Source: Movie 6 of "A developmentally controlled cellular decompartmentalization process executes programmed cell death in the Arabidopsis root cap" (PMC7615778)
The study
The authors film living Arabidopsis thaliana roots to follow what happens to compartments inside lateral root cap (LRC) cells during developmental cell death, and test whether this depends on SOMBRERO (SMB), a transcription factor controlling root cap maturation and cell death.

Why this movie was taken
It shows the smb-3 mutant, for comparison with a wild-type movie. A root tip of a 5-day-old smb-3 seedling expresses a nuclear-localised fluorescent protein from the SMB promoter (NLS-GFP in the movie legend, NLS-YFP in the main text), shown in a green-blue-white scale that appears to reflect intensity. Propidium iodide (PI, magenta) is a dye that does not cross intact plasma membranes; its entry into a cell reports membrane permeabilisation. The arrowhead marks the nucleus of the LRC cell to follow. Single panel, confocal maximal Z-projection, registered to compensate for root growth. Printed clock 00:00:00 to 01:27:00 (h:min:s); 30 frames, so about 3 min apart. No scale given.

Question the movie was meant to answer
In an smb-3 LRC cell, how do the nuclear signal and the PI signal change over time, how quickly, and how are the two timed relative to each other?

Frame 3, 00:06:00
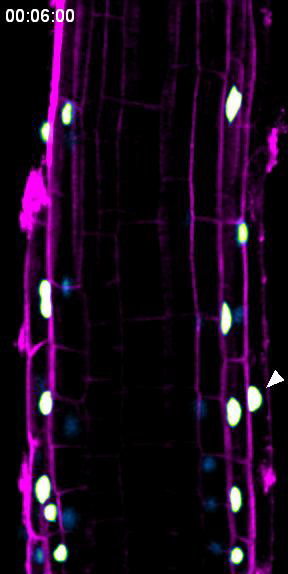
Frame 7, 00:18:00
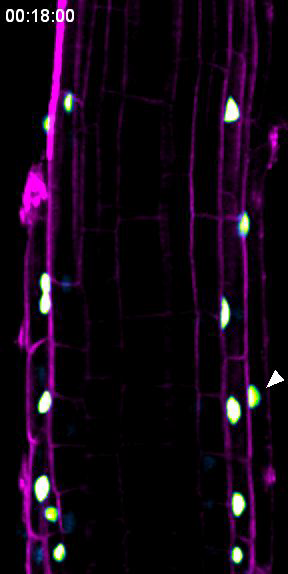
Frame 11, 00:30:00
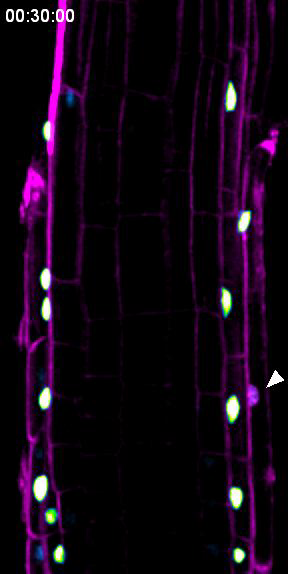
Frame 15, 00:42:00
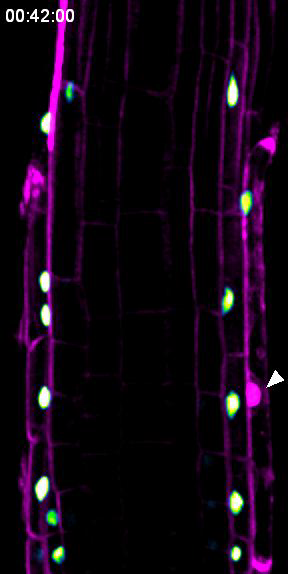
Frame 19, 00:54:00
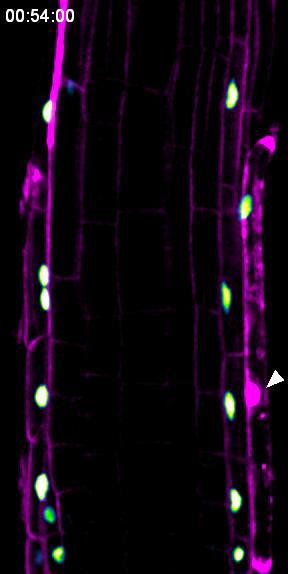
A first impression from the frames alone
The nuclear reporter drains in place, in two phases, before PI entry and without a visible cytoplasmic haze. Seen: the compact nuclear signal weakens by 18 min, is faint by 24 min, and a trace persists to about 42 min while PI fills the same nucleus. Its outline holds throughout. Known: an NLS reporter stays nuclear only while import is energised, and many GFP/YFP variants dim at low pH. Inference: a wholesale envelope rupture should empty the nucleus faster and leave a haze. A gradual loss with a residue fits failure of import with slow leakage through the pores, acid quenching with a residual plateau, or a bound fraction. SMB may therefore control how the nucleus fails (rupture or slow run-down) as well as when. Display saturation hides the true onset.

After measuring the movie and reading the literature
Mutant root-cap nucleus fades slowly before dye entry
In one dying root-cap cell lacking SOMBRERO (1 of 1 followed in this movie), the nuclear fluorescent label dims over about 9 minutes and then lingers faintly while the dead-cell dye enters; the paper already reports gradual fading before dye entry, and the movie cannot tell acidification from leakage.

No test of cause could be run in this cell: there is no pH or envelope readout in Movie 6 and no raw data. What follows is one cell.

Its nuclear reporter is clipped until about 15 min. The decoded signal then falls from 169 to 43 between 18 and 24 min, half-time near 3 min, and fades from 35 to about 10 by 48 min, half-time near 12 min. Propidium iodide rises from 27-30 min, after most of the loss. The outline holds and neighbouring nuclei do not share the fall. No reporter is seen in the lumen, whereas the one marked wild-type cell shows it at once; but display floors differ, so this absence is not established.

The cause remains open. In 2 of 2 dying smb-3 nuclei of Movie 11, the yellow half of a sensor falls three- to four-fold while cyan on the same protein changes little. That suggests dimming before departure, by acid quenching or by loss of energy transfer; these were not separated. Against quenching, the representative pH-sensor trace in Figure 5D drops sharply while the plotted pH recovers, and pH-stable tdTomato in Movie 8 still needs about two frames to fall.

The 2 smb-3 tdTomato cells also speak against the first reader's argument. Both have lumen signal while the nucleus is still clipped, and it does not grow when the nucleus empties. It may be a cytosolic pool spread by vacuolar collapse, so haze, present or absent, says little about rupture. A nuclear remnant persists in 1 of these 2 cells. Counting movies, in-place fading without haze repeats in 1 of 4 opened smb-3 movies.

The paper already reports gradual fading of nuclear YFP before dye entry and names acidification, nuclear permeation or both. Figure 3A seems to show this cell, remnant included. A review describes YFP loss as an acidification readout in plant cell death. Figure 4D shows that a wild-type pH-sensor nucleus can also decline slowly before final loss, and the smb-3 line carries NLS-YFP while Methods also list NLS-GFP-GUS; the speed contrast with wild type may therefore partly reflect the reporter. The images of Figures S3 and S5 could not be displayed.

What is left as new is small: two approximate rates and a remnant in 1 cell, and a two-colour split in 2 nuclei. That SMB sets how the nucleus fails is untested here. Low interest.

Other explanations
1. Import failure and slow leak, diluted below the display floor: 0.4 as main cause. FOR: outline holds; Fig 5D drop; Movie 8 lumen red rises 10 to 37 at frame 3 while the nucleus stays clipped to frame 4; Movie 7 lumen already 47-51 at frame 2 with the nucleus clipped. AGAINST: in 2 of 2 tdTomato cells lumen red does not rise when the nucleus empties (Movie 8: 41, 41, 39; Movie 7: 51 to 51), and a cytosolic pool was visible earlier, so this may be that pool spreading at vacuolar collapse. The same fact makes haze a poor test of rupture.
2. Bound fraction, for the tail only: 0.3. FOR: Movie 7 red spot 56-81 v lumen <=14 at 33-45 min. AGAINST: 1 of 2 only; Movie 8 has no clear remnant (42 v 36), and the Movie 7 spot may overlap an underlying nucleus.
3. Abrupt wholesale rupture: 0.15; does not suit a 9-min fall, but quenching and clipping blur timing.
4. Reporter rather than genotype behind the contrast with wild type: not testable here. smb-3 carries NLS-YFP; Methods list NLS-GFP-GUS as the other pSMB nuclear reporter; that Movie 1 used it is inference.
5. Bleaching, focus, drift: rejected.

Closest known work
Nearest, opened: PMC7615778, the source paper: same fading, order before PI, and the same two candidate causes. Left as new: only two approximate rates and the remnant in 1 cell, and the two-colour split in 2 nuclei. PMC11530775 (passages opened): loss of YFP fluorescence used as readout of cytosolic acidification in BAX-induced death (pH 7.3 to 5.7), and root-cap acidification before vacuolar collapse; no smb-3 nuclear kinetics. PMC10980337 (opened): commentary, steps impaired or delayed in smb-3; no kinetics. PMC11556792, PMC10231456, PMC9796540: search openings only, not opened; not about nuclear leakage.

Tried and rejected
PI bleed-through as the tail: rejected, tail falls as PI rises. Bleaching and focus: rejected. A transient haze in the first Movie 11 strip: rejected, the strip overlapped a moving nucleus; a cleaner strip is at 0.0-0.2 over those frames. A remnant in Movie 1: the steady value near 160 was the drawn arrowhead. Haze as a clean test of rupture: rejected after Movies 7 and 8. A folder 'other7' was present though not requested this session; its numbering and content suggest Movie 4; viewed, not used.

